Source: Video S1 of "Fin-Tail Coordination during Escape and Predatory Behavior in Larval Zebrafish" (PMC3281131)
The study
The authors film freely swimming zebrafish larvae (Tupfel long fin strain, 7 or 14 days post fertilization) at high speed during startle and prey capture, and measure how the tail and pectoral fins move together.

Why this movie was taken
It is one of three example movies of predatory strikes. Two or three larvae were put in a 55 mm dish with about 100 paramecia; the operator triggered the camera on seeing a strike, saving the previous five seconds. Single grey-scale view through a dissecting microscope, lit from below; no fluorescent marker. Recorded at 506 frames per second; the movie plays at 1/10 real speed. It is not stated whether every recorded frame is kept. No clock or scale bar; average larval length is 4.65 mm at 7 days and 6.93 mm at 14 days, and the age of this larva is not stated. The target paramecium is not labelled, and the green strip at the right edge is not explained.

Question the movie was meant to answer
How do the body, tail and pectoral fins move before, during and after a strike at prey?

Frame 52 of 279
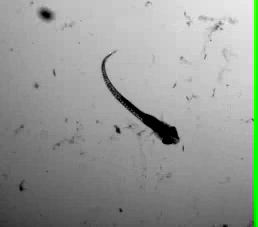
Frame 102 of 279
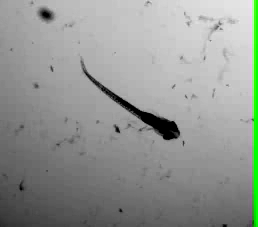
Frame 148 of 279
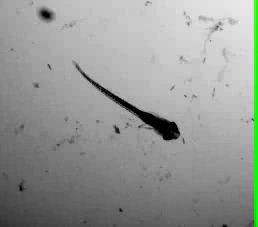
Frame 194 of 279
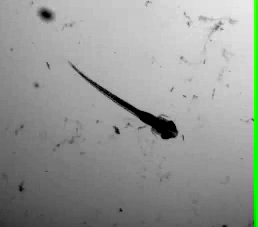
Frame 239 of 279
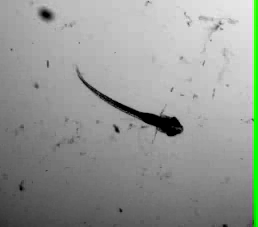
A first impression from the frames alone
Fin sweeps within each bout look evenly spaced, so the capture 'brake' may be the next beat of a fin rhythm. Forward sweeps start at about frames 33 and 54 in the J-turn. In the strike bout they start at about 186, somewhere between 207 (fins folded) and 215 (fins extended), and 232. That gives spacings of about 21 frames, then roughly 23 and 23, or about 42–46 ms, near the 38 ms spacing of the strike tail bends. In the J-turn the fins cycle twice while the tail stays bent to one side, so fin rhythm need not mirror left-right tail alternation. The sweep at prey entry starts within a few ms of the prey vanishing, probably too soon for a reaction to touch or taste. It may be pre-timed, either as a planned brake or as the next cycle of an ongoing oscillator. The onset of the fourth sweep is bracketed only by sampled frames.

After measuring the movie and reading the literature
Fin beats are regular; bite link remains open
A baby zebrafish beats its front fins at fairly regular intervals while hunting, and in three filmed strikes the fins open again within about 2 to 12 thousandths of a second of the prey reaching the mouth, but only one strike can tell a bite-linked movement from the next tick of a fin rhythm, and it favours the bite link.

The tests that would settle this, strikes that miss or at virtual prey, cannot be run: all three movies are successful captures. The control that could be run went partly against my first reading.

A larval zebrafish uses its pectoral fins throughout a hunt. The first reader saw evenly spaced forward sweeps and asked whether the "brake" at capture is just the next beat. The spacing is real. Lamp flicker shows continuous 506 frame/s recording. With frames aligned to the head, the left fin rises through 40 degrees at 34 and 56 in the J-turn and at 188, 210 and 234 in the strike: 43 ms, then 43 and 47 ms. The unknown onset is about 208. The fins beat twice in the J-turn while the tail stays to one side, and in the strike the tail's same-side interval is about 36 ms.

Whether the last sweep is the next beat is harder. In 3 of 3 strikes the first fin movement comes about 2-12 ms after prey reaches the mouth. Only S2 separates the ideas, because its fins are out of step beforehand. A five-frame offset closes to zero or one at capture: the right interval lengthens from 12 to 16 frames while the left shortens from 16 to 11. A rhythm simply carrying on would keep the offset. That is one strike.

Against this, S1 alone looks like a steady rhythm. Folding before the capture sweep is longer than between other beats in S1, S3 and the S2 right fin, but scarcely in the S2 left fin. It is not special to capture either: Fig. 1E shows both fins flat and then opening together in mid-pursuit, one S3 bout has a similar pause, and fins normally start a bout within 0-3 frames of each other in S2.

I favour a bilateral sweep issued with the bite, at about 45%. A rhythm released when the tail's propulsive bend ends explains much of the same evidence. The cause is untested. A touch reflex is unlikely in S1 and S2 and not excluded in S3.

Most of this is in print. Fig. 6 plots these three strikes, with fins low at capture and then rising together, and Fig. 5B a two-beat J-turn. A review reports fin beating near 30 Hz, possible without the body axis, and joint abduction at bout start. What remains new is the measured intervals, the latency and one strike's realignment. The observation is confirmed; its interpretation is partly supported.

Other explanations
1. Fin rhythm gated by swimming phase: fins tuck during propulsion and a new cycle starts, fins together as at a bout start, when it ends (about 27%). For: S1 sweep follows the last tail bend at 226; S3 fins fold during the S-start; active adduction in fast swimming and joint abduction at bout start are reported; Fig. 1E shows hold and joint opening without capture. Against: nothing decisive. Tail end and mouth opening coincide in these clips.
2. Free-running rhythm, capture sweep the next cycle (about 20%). For: S1 spacing, S2 left fin, beating in the J-turn with the tail held to one side. Against: S2 offset closes; S3 intervals change (left peaks about 303, 324, 340, 354, 367).
3. Reaction to touch or taste (about 8%). For: movement follows prey contact in 3 of 3. Against: 2-6 ms in S1 and S2 is too short by general knowledge, given a 5.3 ms average short-latency startle quoted in the source. S3, about 10-12 ms, does not exclude it.
4. Dropped frames or compression: rejected.

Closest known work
Nearest: PMC3281131 (source, opened). Same strikes and sweeps plotted, simultaneous opening after capture stated. Left as new: measured beat intervals, the 2-12 ms latency from prey entry, and the S2 comparison of left and right intervals across capture (one strike).
PMC4097112 (Hale 2014 review, passages opened): larval fins beat near 30 Hz in a narrow range, often abduct together at bout start then alternate, can beat without the body axis, and are actively held in during fast swimming. Same: a fin rhythm that does not need the tail. Differs: slow swimming, not prey capture; S1 is about 21-23 Hz.
PMC3675323 (homing strikes, keyword passages opened): completed and aborted larval strikes compared; no fin intervals in the passages read.
PMC12237402 (keyword passages opened): strike types across larval fishes; no pectoral-fin passage returned.
Higham 2007 (braking in centrarchid feeding) is only cited in PMC4097112; not opened.

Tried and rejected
My own claim that a folded hold marks all three captures: narrowed after comparing non-capture troughs and Fig. 1E. It holds for both fins in S3, the left in S1 (right by montage) and only the right in S2, and is not specific to capture.
Raw frame differencing failed because of lamp flicker. First S3 alignment failed, redone. Automatic right-fin tracking was fooled by debris and S3 by body motion; an automatic up/down crossing detector was also unreliable (a check mislabels several directions, such as right-fin S1 debris), so those traces were read by eye from plots and montages, with no blind scorer. The S2 right crossing at 294 is read from the plot. Snout darkness as a gape measure is mixed with the prey image, so gape times are by eye. Searches found no paper testing brake timing against the previous beat; they cover open titles and abstracts only.

